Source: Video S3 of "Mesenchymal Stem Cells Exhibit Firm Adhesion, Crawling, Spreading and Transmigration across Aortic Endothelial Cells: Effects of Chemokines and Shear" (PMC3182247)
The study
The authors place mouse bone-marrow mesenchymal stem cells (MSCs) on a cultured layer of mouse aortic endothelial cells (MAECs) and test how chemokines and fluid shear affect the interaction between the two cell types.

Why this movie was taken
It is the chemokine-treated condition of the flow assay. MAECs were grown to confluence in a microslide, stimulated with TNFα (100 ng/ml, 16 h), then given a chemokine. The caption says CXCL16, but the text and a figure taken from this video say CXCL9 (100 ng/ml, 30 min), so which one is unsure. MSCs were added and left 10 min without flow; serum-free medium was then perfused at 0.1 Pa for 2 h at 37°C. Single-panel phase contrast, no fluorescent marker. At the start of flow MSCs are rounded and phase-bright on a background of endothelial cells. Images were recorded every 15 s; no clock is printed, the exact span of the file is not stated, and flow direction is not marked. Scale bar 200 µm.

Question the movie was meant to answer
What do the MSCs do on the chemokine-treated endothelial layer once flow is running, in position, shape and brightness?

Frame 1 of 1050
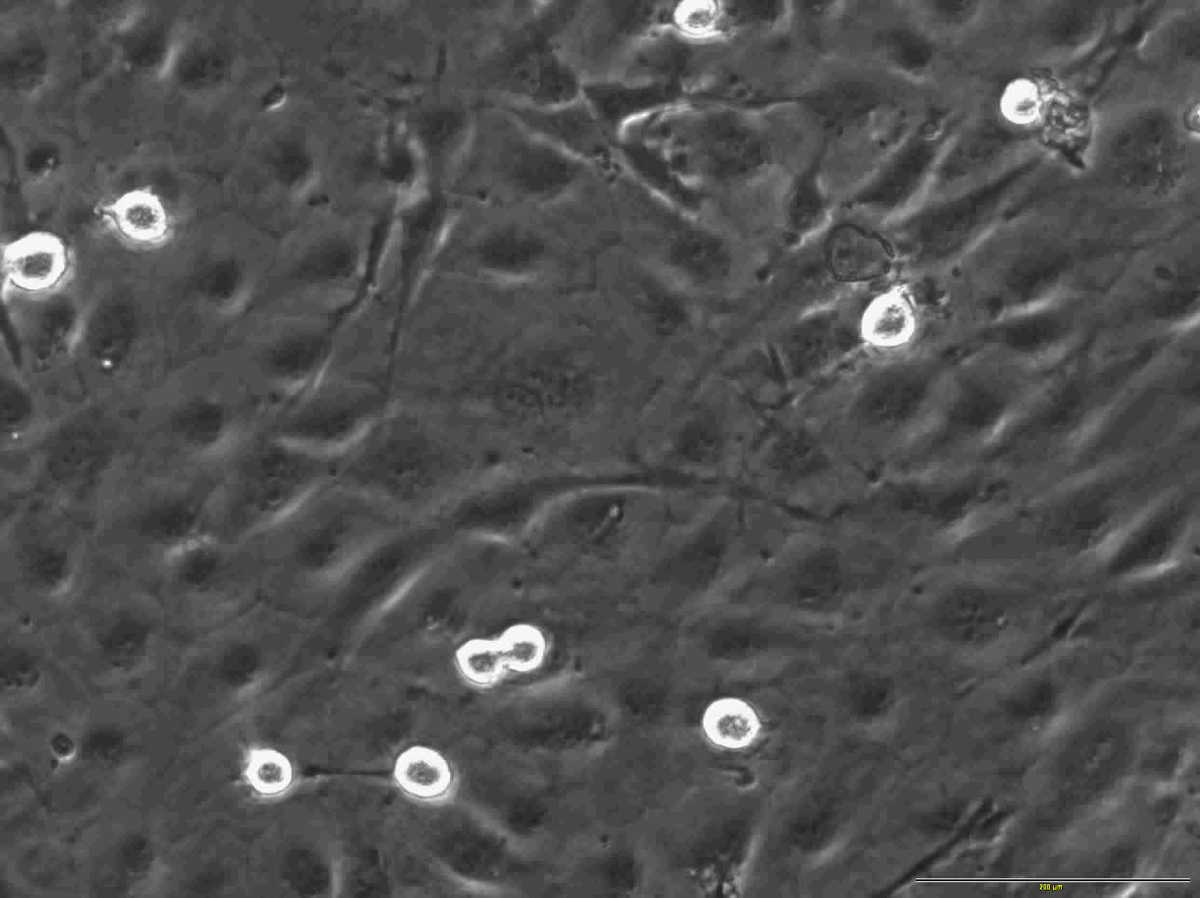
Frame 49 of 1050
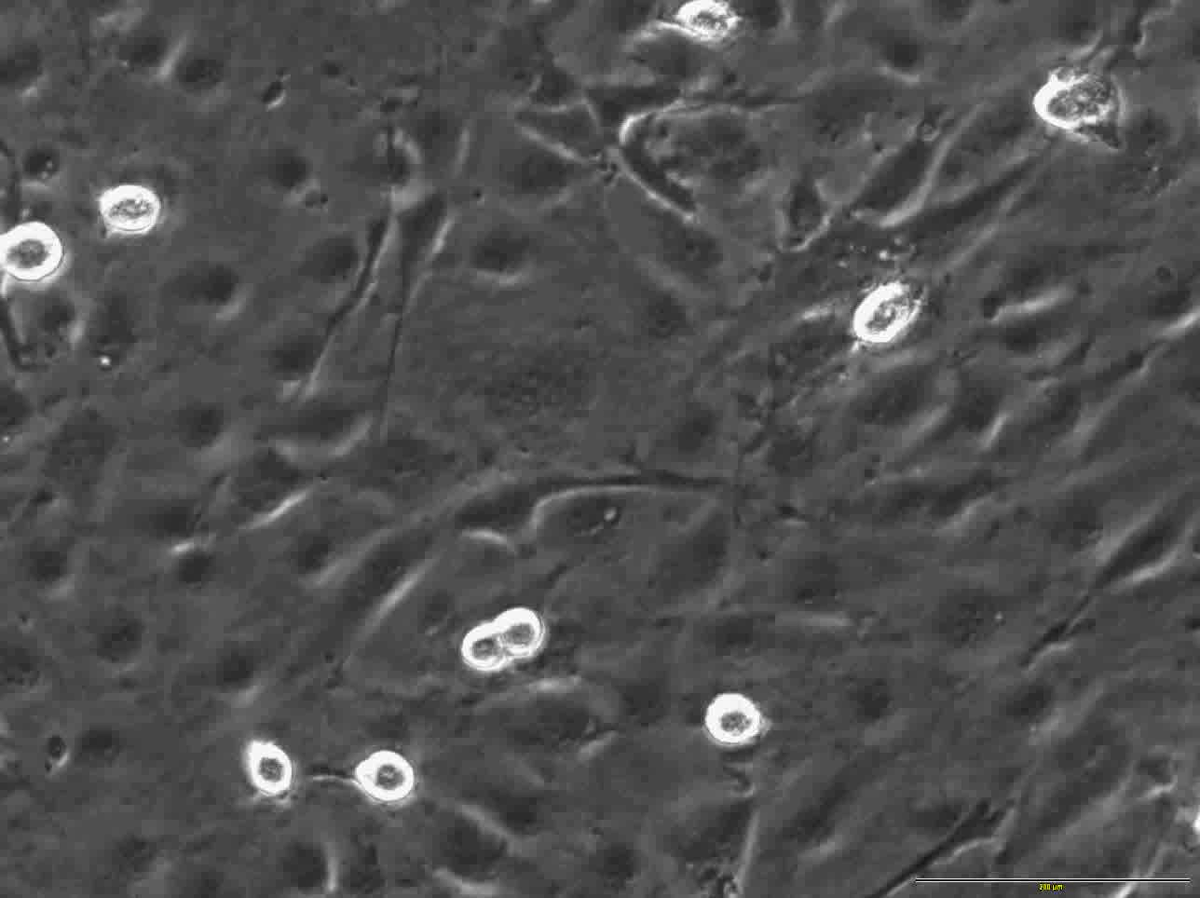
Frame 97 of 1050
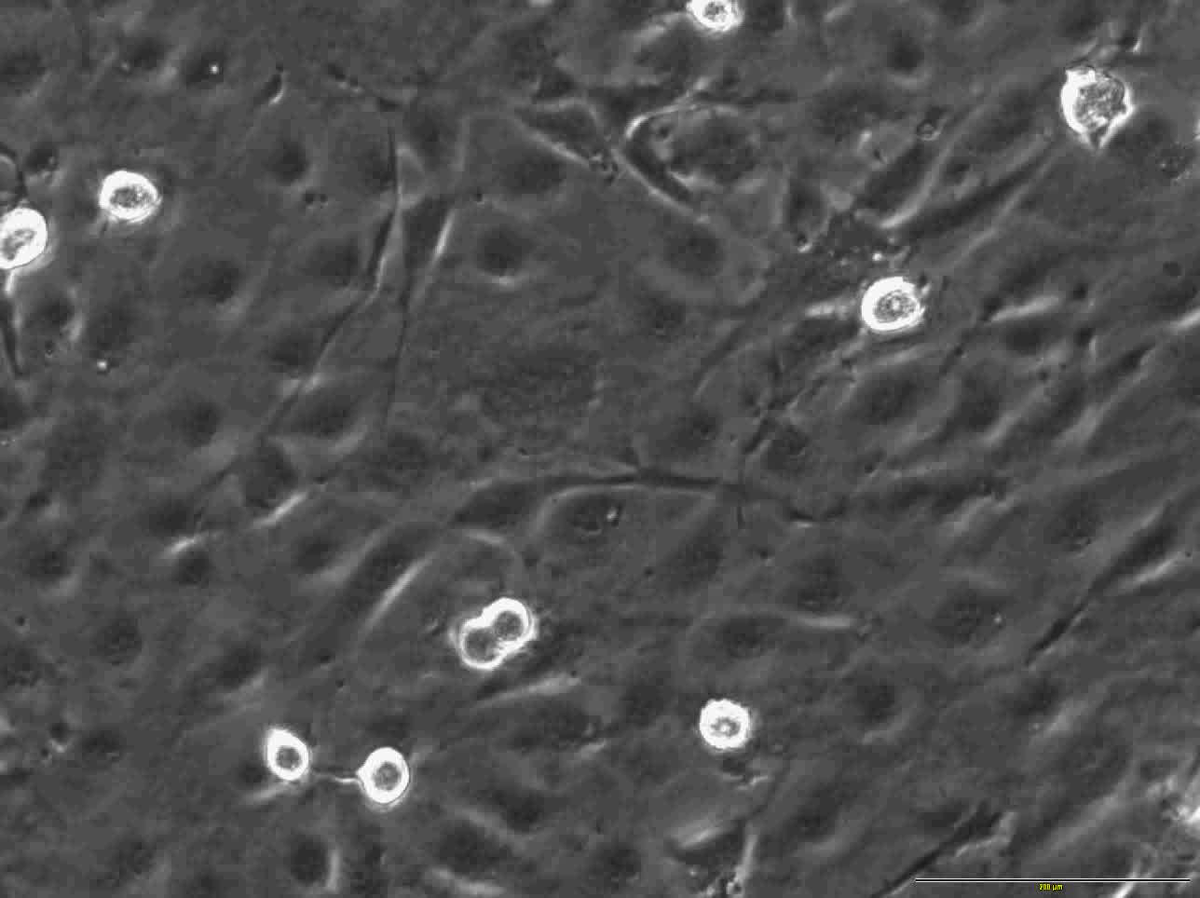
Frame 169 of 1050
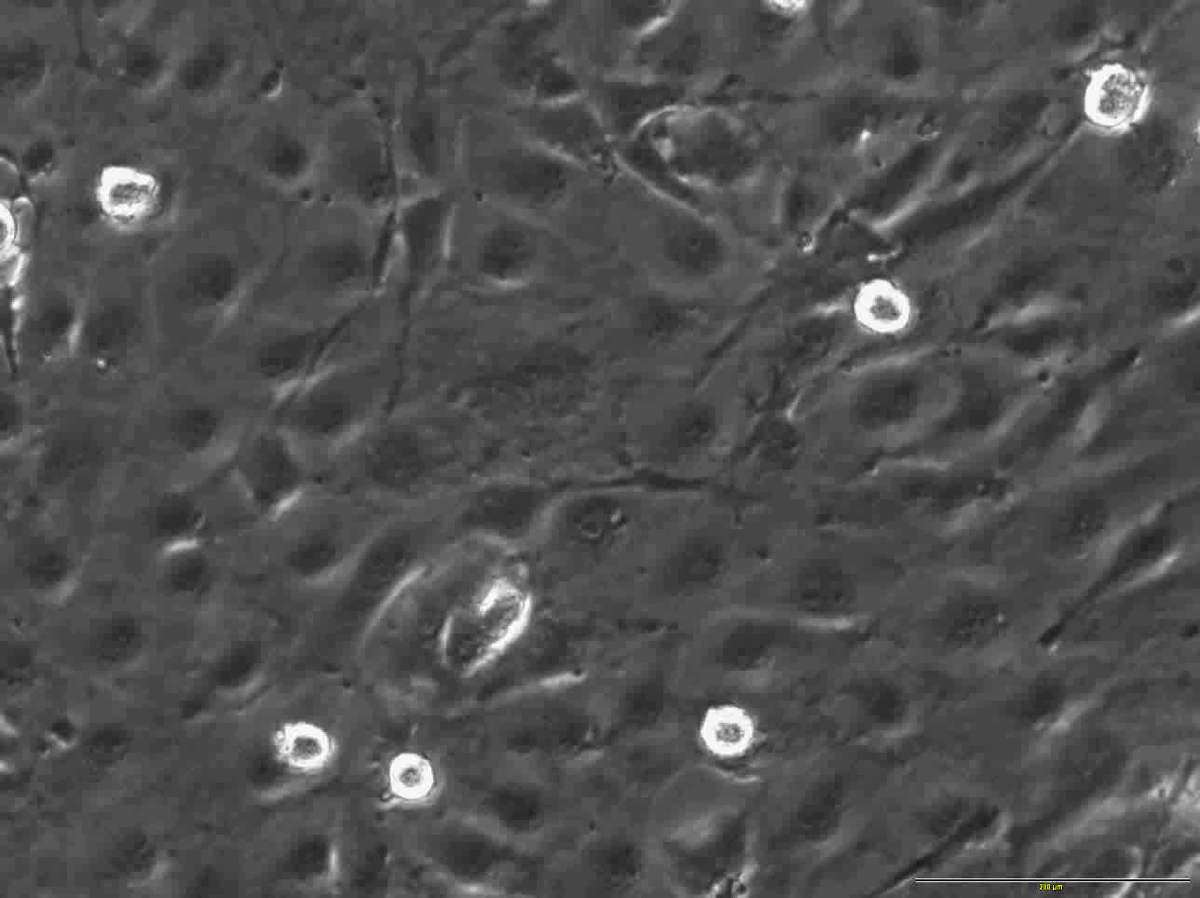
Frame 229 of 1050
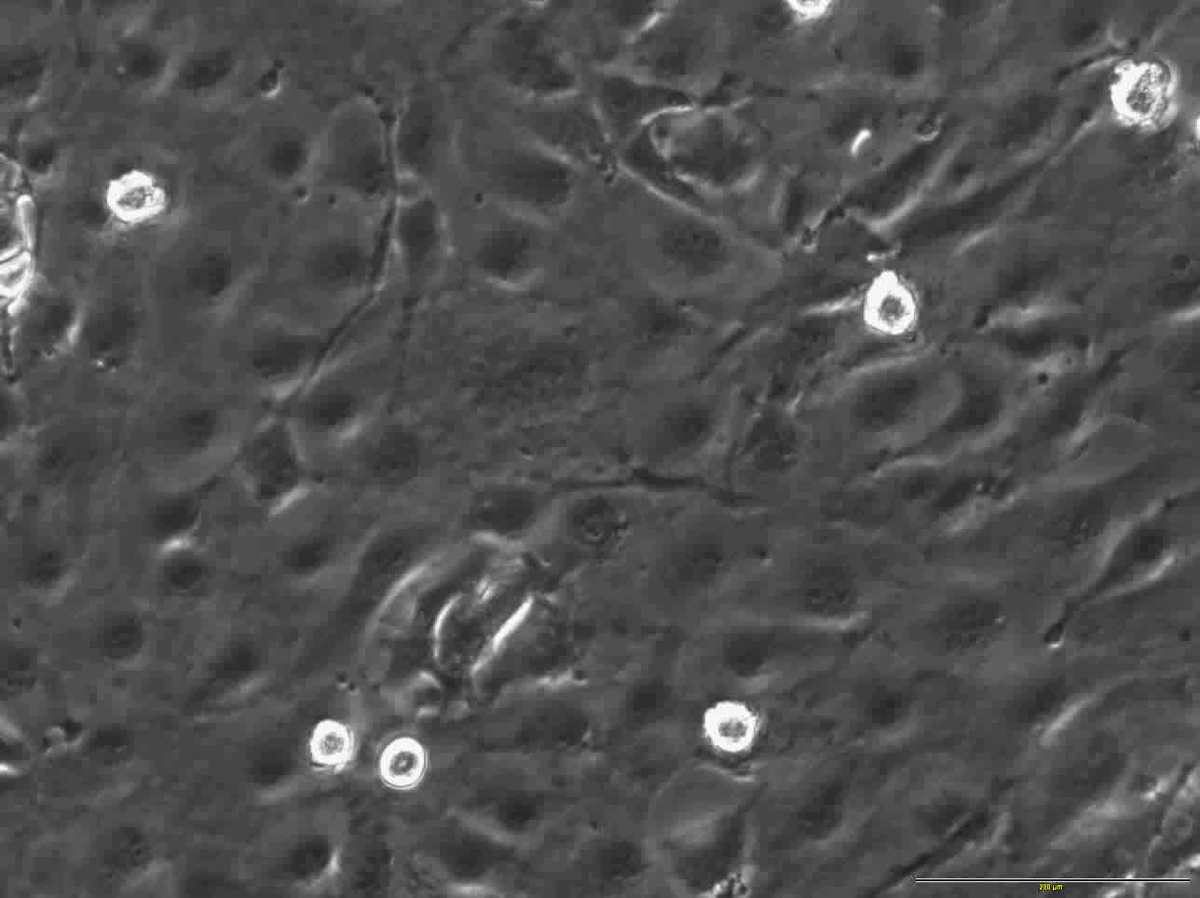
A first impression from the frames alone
A thin rounded outline grows beside the doublet before its body loses height. The frames show a faint curved border near the doublet early on. It becomes a clearer rounded outline by frames 90-120, while at least one doublet cell is still thick. By frame 150 it is a pale oval much wider than the cell bodies, which sit at one side of it, and by frame 229 it is structured. The footprint may therefore form before the body sinks. Inference: a thin MSC lamella could already be spreading under or between endothelial cells while the body stays above. Alternatively, the endothelium could be changing first and making the site permissive. Part of the border is present at frame 1, so the outline may be partly an endothelial edge.

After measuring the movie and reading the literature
Endothelial edge brightens beside flattening stem-cell pair
In one event, the rounded outline beside two settling stem cells is mostly an edge in the vessel-lining cell layer that was there from the start; it brightens at the same time as the cells begin to change, and the space inside fills only as they flatten.

A pair of mesenchymal stem cells flattens on the endothelial layer within roughly the first 25 minutes of flow. The first reader suggested that a rounded outline grows there before the bodies lose height. The test of that order came out against it: the left arc first departs from baseline at frame 39 and the doublet's bright area at frames 41-49. They begin together.

The outline is real, but most of it does not grow. Its two bright arcs are present in the first frames and stay within about 5 pixels, under 4 µm, of where they began. The left arc nearly doubles in contrast by frames 109-120, a rise matched by none of 48 other edges at that time and by 1 of 492 edge samples across the movie, with the caution that the arc was chosen because it had been noticed. The top arc rises and falls back. Faint links later join the arcs to the doublet.

One weaker statement survives: at frames 97-120 the outline looks nearly closed while the doublet keeps about two thirds of its bright area. The space inside keeps its mean brightness until about frame 132, then brightens against the arc and gains texture as the second cell collapses. The inference is that stem-cell material reaches the outline during flattening. Against this, the interior became smoother earlier, which a very thin sheet could also produce.

A second oval nearby gains its rim by frame 97 beside a cell that stays round until about frame 500 and then spreads next to it, not into it. So a smooth outline can arise here without a neighbour flattening. The paper's Figure 3 shows this oval without comment. Of five flattening sites examined in this movie, only the doublet fills such an outline.

In Video S2, two of three groups put out a dark granular skirt before flattening, one of them measured. Thin spreading before loss of height therefore occurs in this assay, but those skirts look different from the pale smooth area here. Video S1 has no settling event to test.

The best reading is a pre-existing endothelial edge that changes beside the settling cells and later bounds their spread area (about 65%). A hidden stem-cell lamella remains possible (about 20%). Which cell owns the edge, and why it brightens, is untested: phase contrast cannot tell.

The source describes pseudopods and phase-dark spreading, not this outline. Tumour cells that push protrusions through an enlarging endothelial opening before flattening are already known. What is left as new is one unlabelled event.

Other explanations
(1) Thin MSC lamella within or under the endothelium before the body sinks, about 20%. For: interior smoothing, segment C, 3.6 µm outward shift of A; a skirt precedes flattening in 2 of 3 S2 groups. Against: onset is simultaneous with body change, no advancing front, arcs present at frame 1, interior brightness flat to 132, S2 skirts look dark and granular; 4 of 5 main-movie sites show no such filled outline. 
(2) Endothelial gap, thin patch or blister opening independently of the MSCs, about 10%. For: the second oval beside a round MSC. Against: the doublet spreads exactly there. 
(3) Focus, drift or compression artefact, about 5%. Against: drift under 2.5 px and comparison edges do not rise. It could still affect the faint C and D.

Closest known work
Nearest: PMC4266671 (opened, passages). Uveal melanoma cells send protrusions through an endothelial junction opening that expands, then flatten into the monolayer, with transient projections beneath it. Same: protrusion and opening precede flattening among endothelial cells. Differs: tumour cells, DIC, hydrogel. 
PMC6433661 (opened, passages): electron microscopy of intercalating melanoma cells and of breast cancer cells covered by endothelial processes; active endothelium, but fixed and without time order. 
PMC3182247 (source, opened): pseudopod before phase-dark spreading; cites Steingen et al. on MSC integration (not found, not read). 
PMC4773234 (search abstract only): lamellipodia with blebs in mesenchymal precursors, no endothelium. 
Left as new: only one MSC doublet whose neighbouring endothelial edge brightens as the cells begin to change, then bounds their spread area.

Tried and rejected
Outline-first order: rejected by onset test. General brightening of edges, or of edges near MSCs: rejected (1 of 492 samples; 0 of 92 near bright cells). Random-segment null: cannot certify C and D before about frame 109. Filled-footprint and dark-interior measures broke when the body ring opened at about frame 100. Lower-left ridge: no signal and no positive check at that spot, so inconclusive. A check failed for memory. Searches in checks gave no closer MSC paper. Cannot be run here: membrane label, VE-cadherin, z-stack, replicate videos.

